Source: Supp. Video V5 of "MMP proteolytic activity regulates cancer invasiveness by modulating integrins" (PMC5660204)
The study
The authors culture human cancer cell lines (MCF-7, MDA-MB-231 and HT-1080) on collagen I-coated polyacrylamide gels and use the broad-spectrum matrix metalloproteinase (MMP) inhibitor GM6001 to test whether MMP activity affects cell spreading, motility and mechanics.

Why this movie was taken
It belongs to a set of random 2D motility movies of untreated, DMSO-treated and GM6001-treated cells. This one shows HT-1080 cells given DMSO only, the vehicle control, on a stiff gel (4.6 kPa) in medium with 2% serum. Single panel, greyscale transmitted-light view, 20x objective, no fluorescent marker. The coloured dots and lines are overlaid manual tracks of individual cells (Fiji/ImageJ); the colours appear only to tell tracks apart. Filming began after 8 h of incubation, one frame every 10 min for 3 h (19 frames). No clock is printed. Scale bar 50 µm.

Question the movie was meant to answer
How do individual vehicle-treated HT-1080 cells move on the stiff gel, in speed and directionality, over the recording?

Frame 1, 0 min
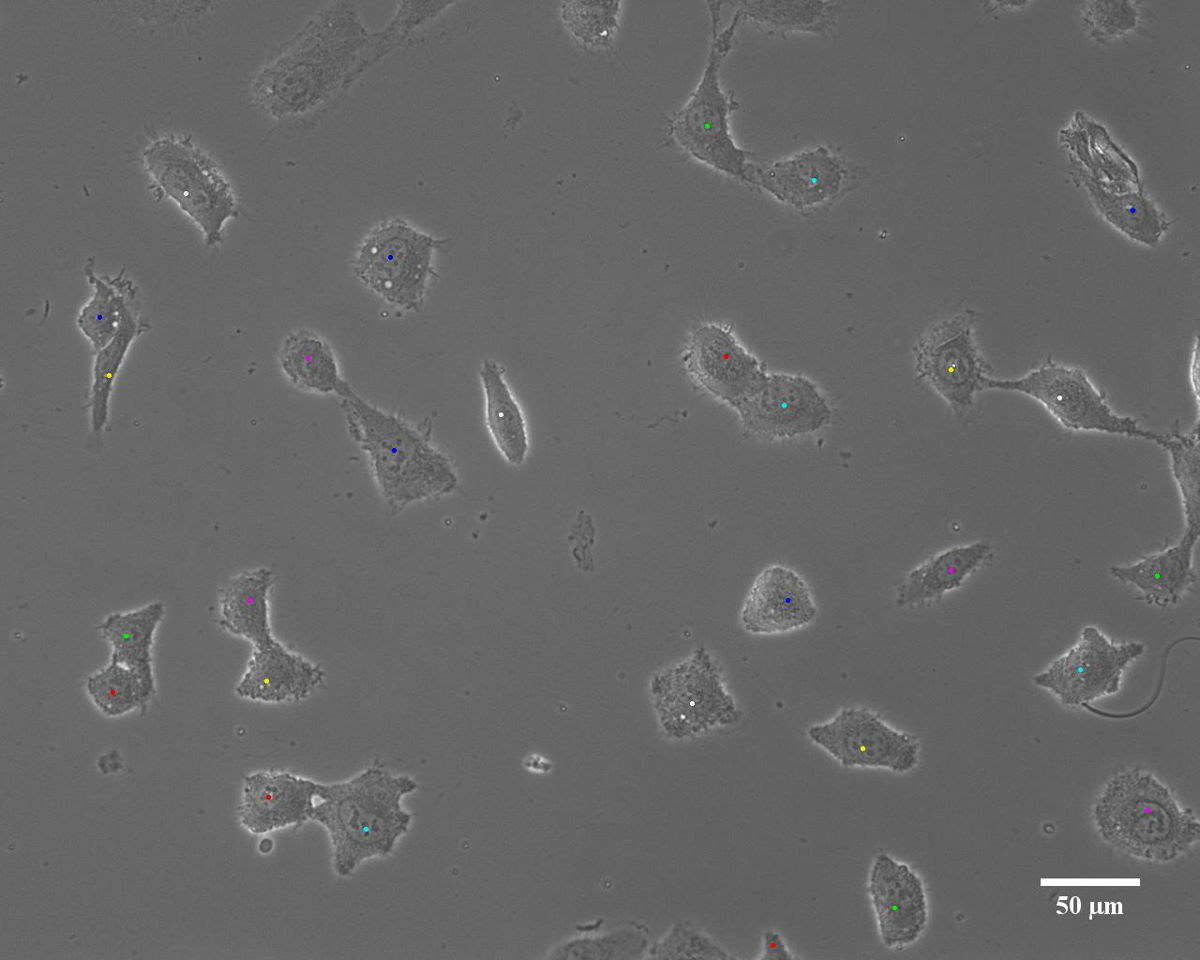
HT-1080 cells are human fibrosarcoma cells that crawl in a mesenchymal way. Actin polymerisation pushes the front outward, integrins grip the collagen I coating, and myosin II pulls against those adhesions until the rear lets go. On a gel of 4.6 kPa the adhesions meet enough resistance to build traction. HT-1080 cells are known to make abundant MMPs, including the membrane-anchored MT1-MMP, which can cut collagen and surface adhesion receptors. DMSO alone should leave these enzymes active, so this movie sets the baseline speed and directionality against which GM6001 is judged.

After 8 h the cells are attached and mostly well spread, and their shapes vary: spindles, polygons with several corners, and broad rounded cells with a visible nucleus. Many margins bristle with short protrusions, so cells probably probe the collagen in several directions, and few show one clear front. The compact, rounded-triangular cell in the close-up may be polarised, but a still cannot give its heading. The culture is sparse, yet many cells touch in pairs or stay joined by thin processes; these could be recent sisters, chance contacts or unreleased tails. The tracks are only starting points, so speed and persistence are still unknown.

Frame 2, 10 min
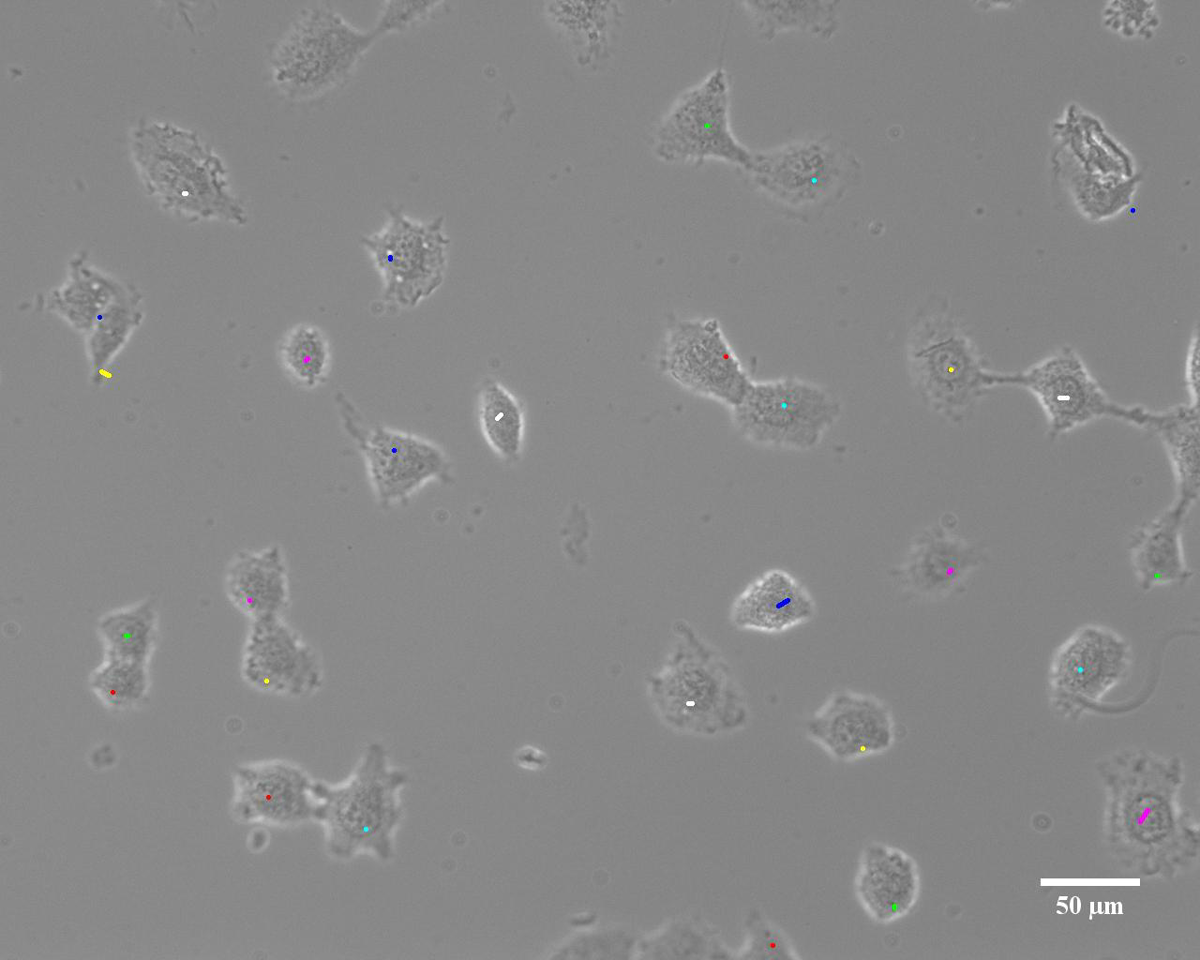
The HT-1080 cells mainly remodel and retract over this interval, with little net travel. Several pull in their long ends: the upper cell of the top-centre pair draws its body back from a long process, leaving a thin thread, probably a retraction fibre. The isolated spindle shortens, the central chain cell gathers into a polygon still tethered on both sides, and the four-cornered cell near the curved fibre loses its points. Myosin II contraction with adhesion release at the tips could do this within minutes. One joined pair has come apart: the smaller partner is compact, while the larger keeps a tapered process pointing toward it, so that link was releasable.

Spreading continues elsewhere, as the large cell at the lower right broadens. Such widespread rounding might partly reflect disturbance at the start of filming, and defocus blurs thin margins. Debris shifted together by a few micrometres, about as far as the longest tracks, so speed and heading are still unreadable.

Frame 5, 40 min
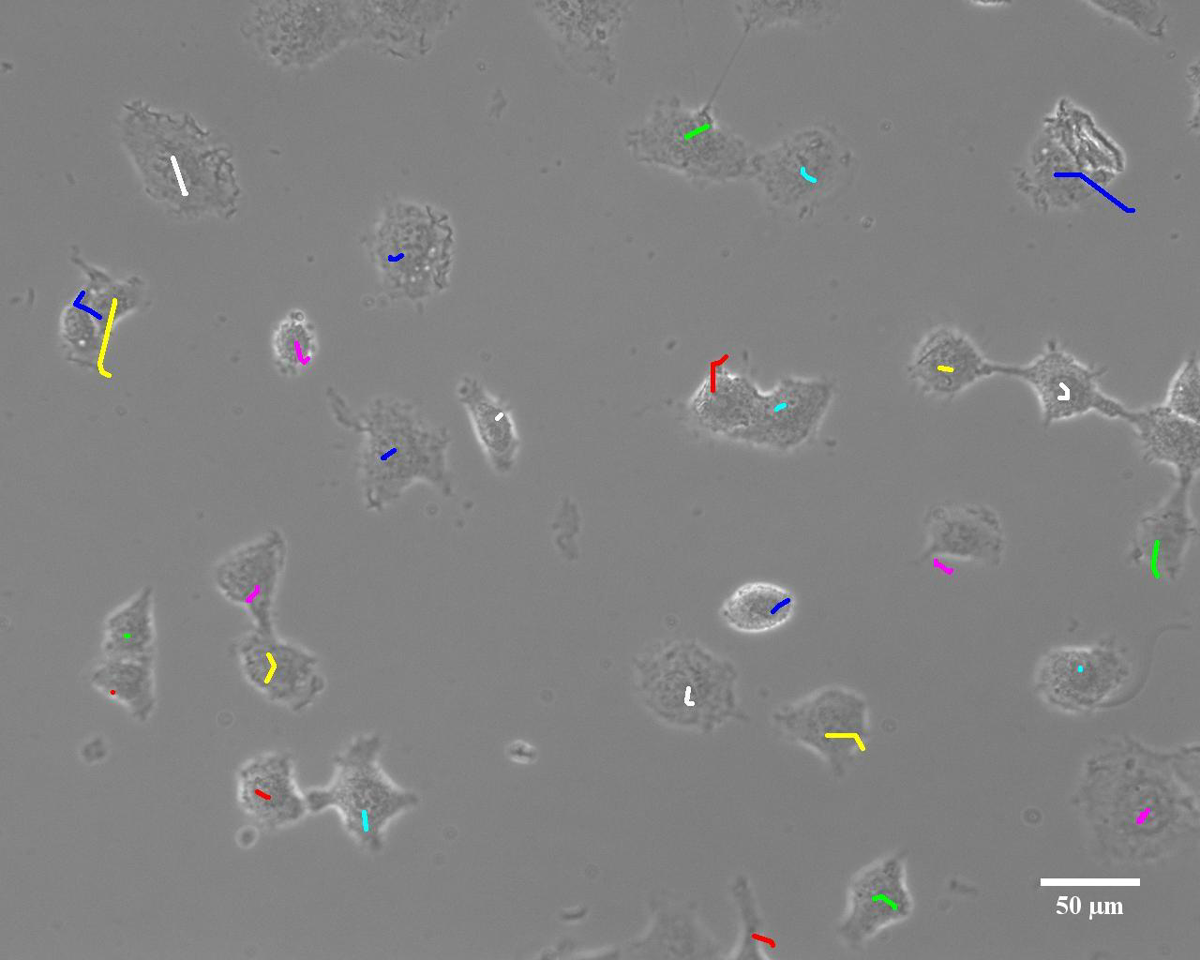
The HT-1080 cells shift from retraction back to spreading, though not in step, which supports a brief contraction early in filming. Probably renewed Arp2/3-driven actin assembly pushes lamellae forward while new integrin adhesions hold them. The spiky cell at upper left fills out, the isolated spindle lengthens again, and the folded cell at upper right lays a flat sheet over the gel by 30 min.

A few cells translocate. In the central pair, the upper cell compacts by 20 min and then slides against its partner. The cell right of centre elongates, then draws its body away from a thin rear tail. The chain stays tethered, and its leftmost cell contracts by 40 min, so contraction continues locally.

Tracks poorly represent this travel: one marker stays with that trailing tail, another jumps from a retracting process to a cell body, and shared drift adds about 6 µm. Movement looks slow and intermittent, with little persistence yet.

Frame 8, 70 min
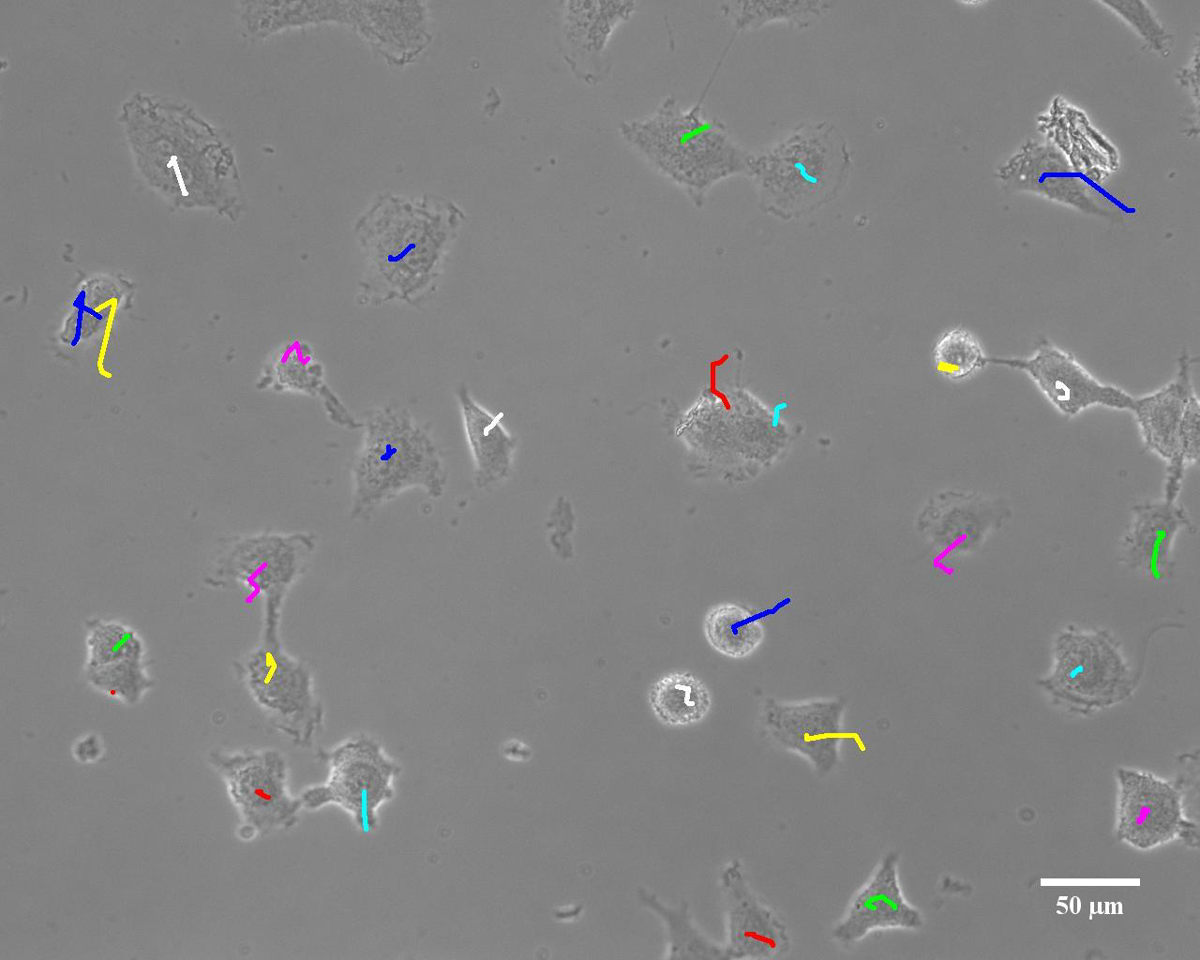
Several HT-1080 cells now round up while others stay spread. The isolated cell below the central pair becomes spherical by 50 min, the leftmost chain cell by 60, and the broad cell below the first is drawn into a ball by 70. Mitotic rounding, with adhesion disassembly and RhoA-driven cortical tension, would fit this pace, and the chain cell stays tethered as dividing cells often do. No chromosomes or furrow are resolved, so contractile detachment remains possible; division would settle it. The large lower-right cell also contracts, but stays angular and therefore probably anchored at its corners.

Contacts are remade too. The central partners close their notch into one mass with a shared lamella, more likely overlap than fusion. The small cell that separated earlier does not respread: from 50 min it carries a rim of small rounded protrusions that change every 10 min, probably blebs lifted off a contracting cortex. By 70 min its blebbing body touches its neighbour's tapered process again.

Net travel stays small. The triangular cell beside the rounded pair advances perhaps 8 µm after drift. The trailing-tail track's reversal is mostly its marker moving onto the cell body, and rounding also shifts body centres without crawling.

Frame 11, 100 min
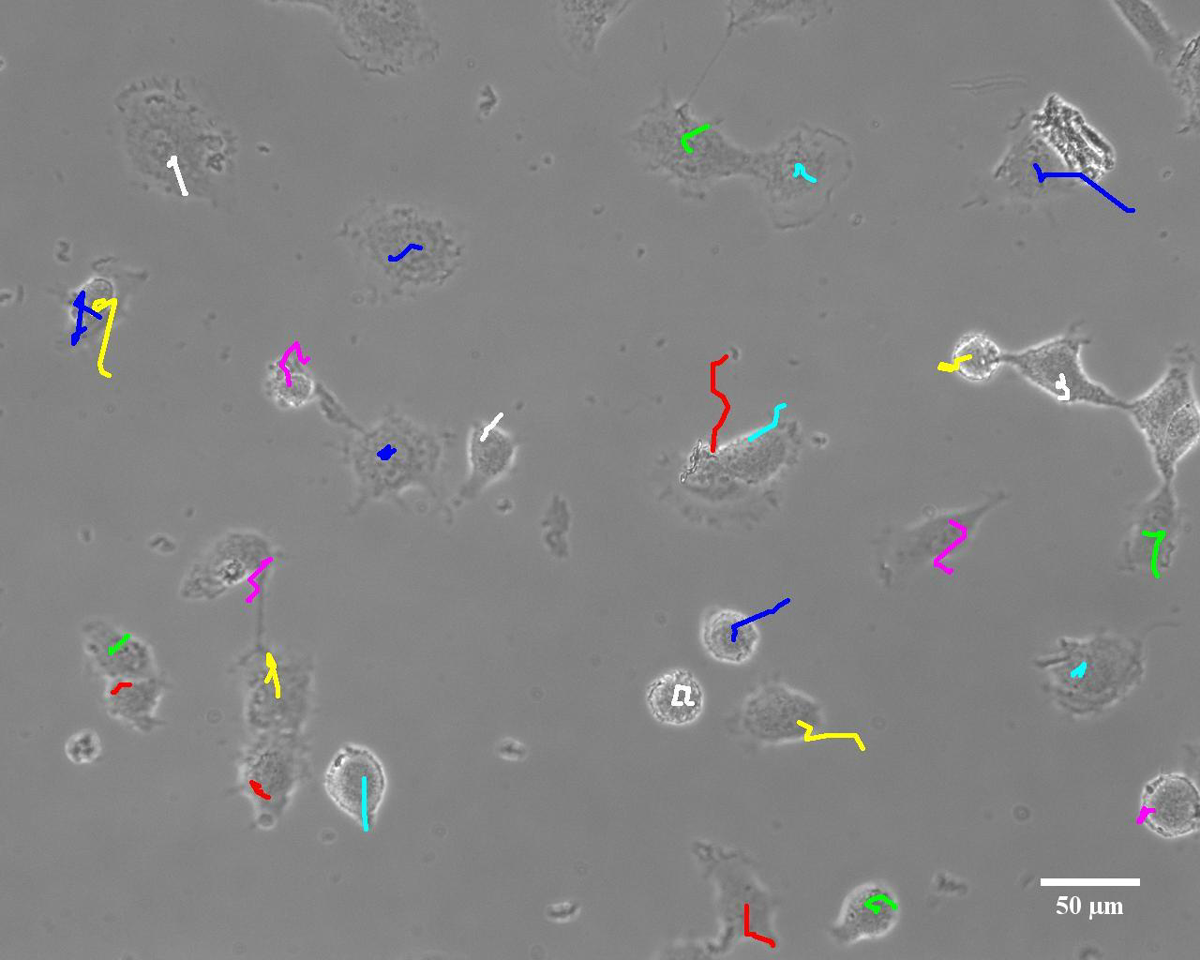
The HT-1080 population continues to split between rounding and crawling. The two round cells below the central pair and the round chain cell show no furrow, so mitosis stays unproven. The large lower-right cell rounds too, so its presumed corner anchors let go. The triangular cell at the bottom draws in its points, and the lower-left cell drops its link by 80 min and becomes teardrop-shaped. Probably cortical contraction and adhesion loss are shared, but not all of these cells need be dividing.

The central pair gives the clearest directed movement so far: both bodies advance roughly 15-20 µm behind a broad lamella, leaving a smooth, taut rear, as expected if front actin assembly is coupled to rear myosin contraction. Their markers follow the bodies, so this exceeds drift.

Elsewhere, the cell right of centre stretches at both ends without much travel. One bridge at lower left thins to a thread as its upper cell pulls away. At the left, the partners in two crowded clusters become easier to tell apart, and in the left-edge cluster one rounds up on the other. Each cluster already held two cells in the first half hour, so these are not new sisters. The small blebbing cell stays pressed against its neighbour's process.

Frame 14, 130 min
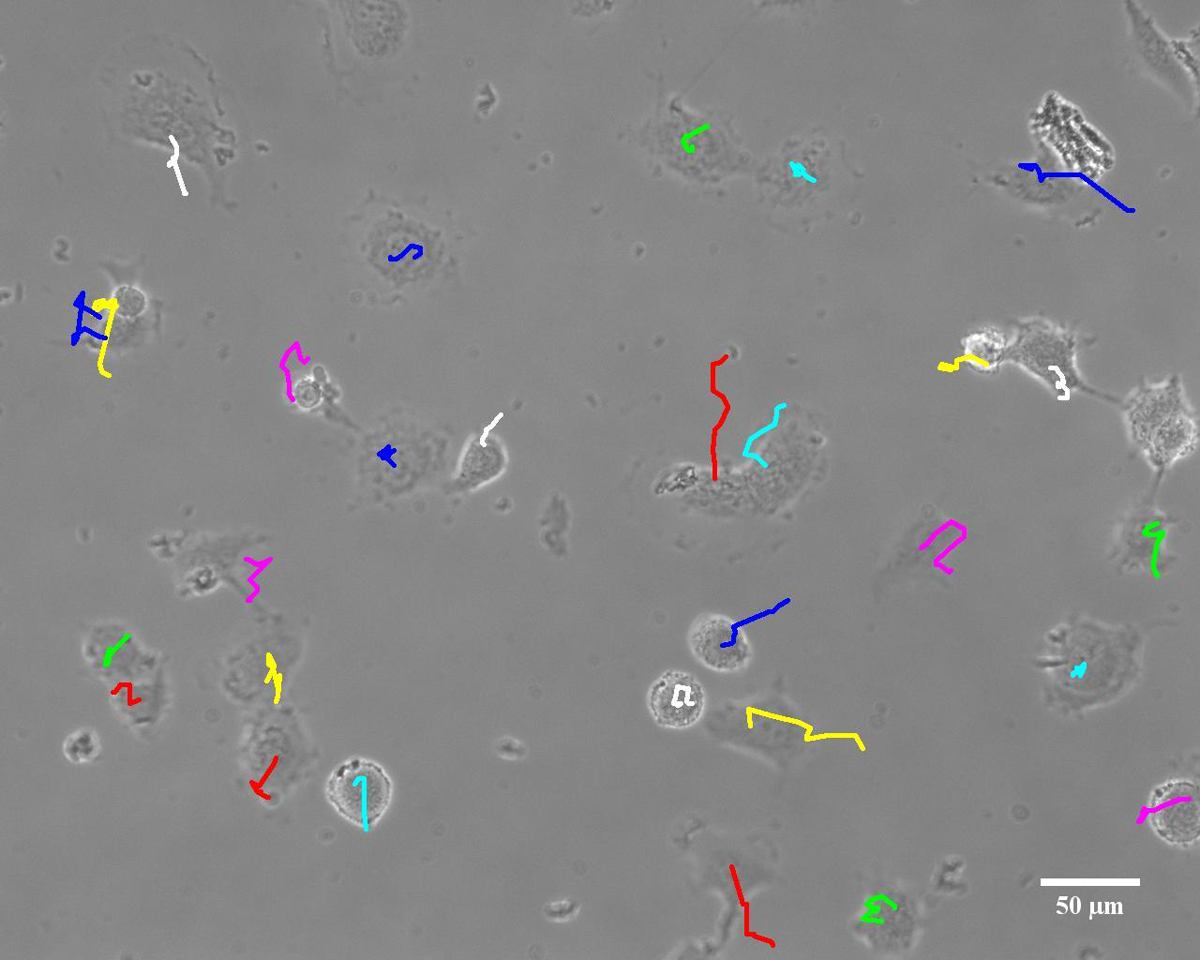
Rounding in these HT-1080 cells proves at least partly reversible. The small cell at the bottom, compact at 100 min, respreads with a spiky margin by 120 min without dividing, so its rounding was probably contraction with adhesion loss. The two round cells below the central pair show no furrow after roughly 60-80 min. Two cells in the untreated companion movie stayed round for about 70-90 min before cleaving, so that wait does not yet argue against mitosis. The round chain cell is drawn up against its neighbour as their bridge shortens, and its outline becomes uneven. At left, the tethered compact cell keeps blebbing, now with larger lobes; cortical contractility can lift membrane off a weakened actin cortex in this way.

Crawling continues. The bottom-edge cell widens its fan-shaped front over a narrow tail; the front gains about 10-15 µm, while its marker moves farther because it passes from tail to body. The cell right of centre reels in its rear process. In the central pair the bodies move another 13 µm or so and the lamella's edge gains a similar distance, so front and rear still keep pace. The flattening cell beside the round pair moves less than its marker suggests.

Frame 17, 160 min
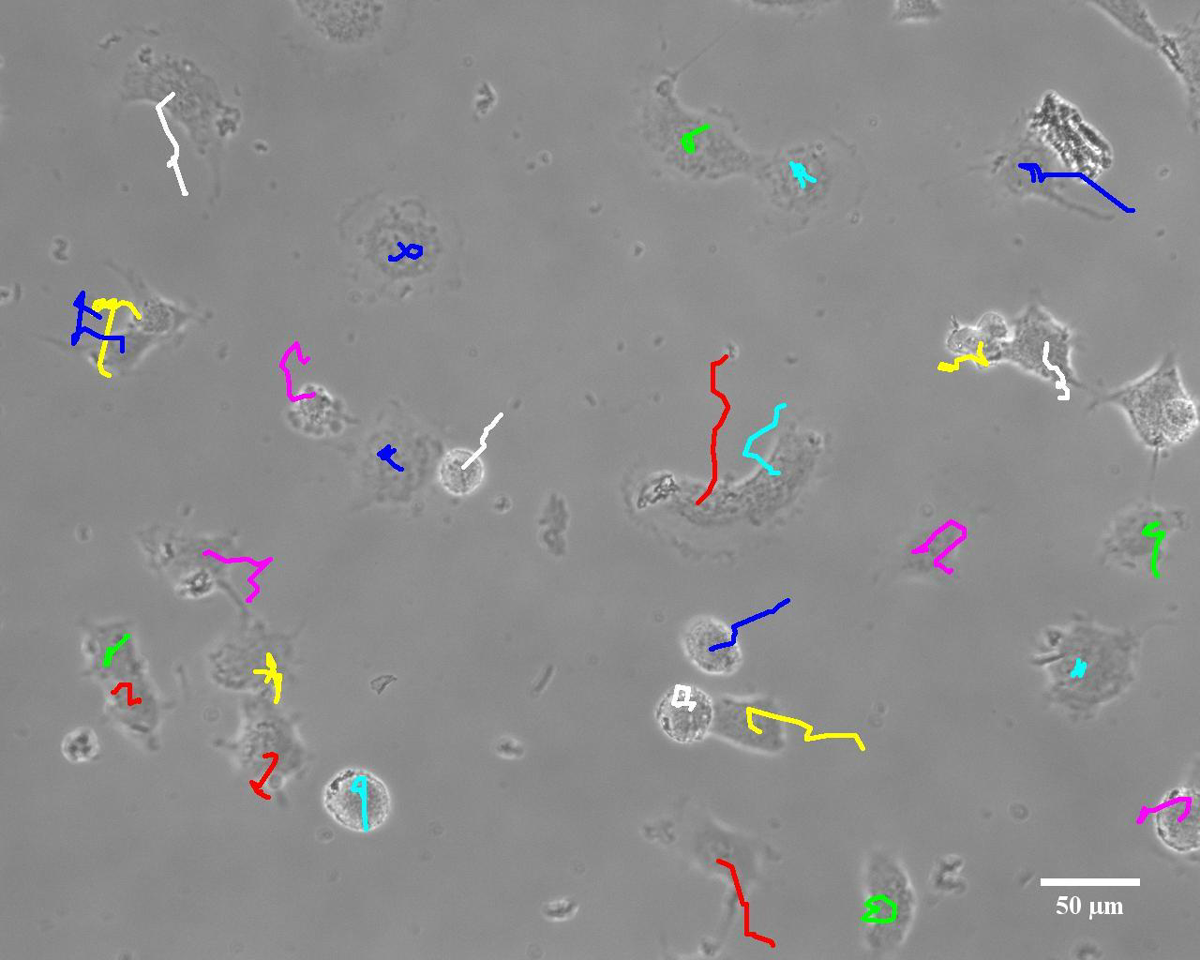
Rounding and spreading keep trading places in the HT-1080 population, so rounding often looks like a switch in adhesion and cortical tension. In the left-edge pair, the round cell perched on its partner flattens by 150 min and pulls out pointed processes, probably by rebuilding integrin adhesions, while the teardrop cell at left of centre becomes spherical. The tethered cell beyond its neighbour keeps changing lobes every 10 min, which supports blebbing. The round chain cell at right becomes two- then several-lobed; blebs are likely, but a late division is not excluded. Its neighbour loses its thin link to the next cell by 160 min. The two round cells below the central pair still lack a furrow after about 90-110 min, so ordinary mitosis becomes unlikely. The lower one is loosely held: it shifts about 11 µm to meet the flattened cell by 140 min, then moves back with that cell attached and narrowing into a bar.

Crawling slows. In the central pair, both bodies gain only about 5 µm and the lamella's edge gains none, while the left end swings about 10 µm sideways, widening the pair into a crescent. Their markers move farther because they pass from the rear rim into the bodies. The fan-shaped cell turns, its front shifting about 14 µm mostly sideways as its tail thins. The small respread cell elongates almost in place, and the cell right of centre shortens.

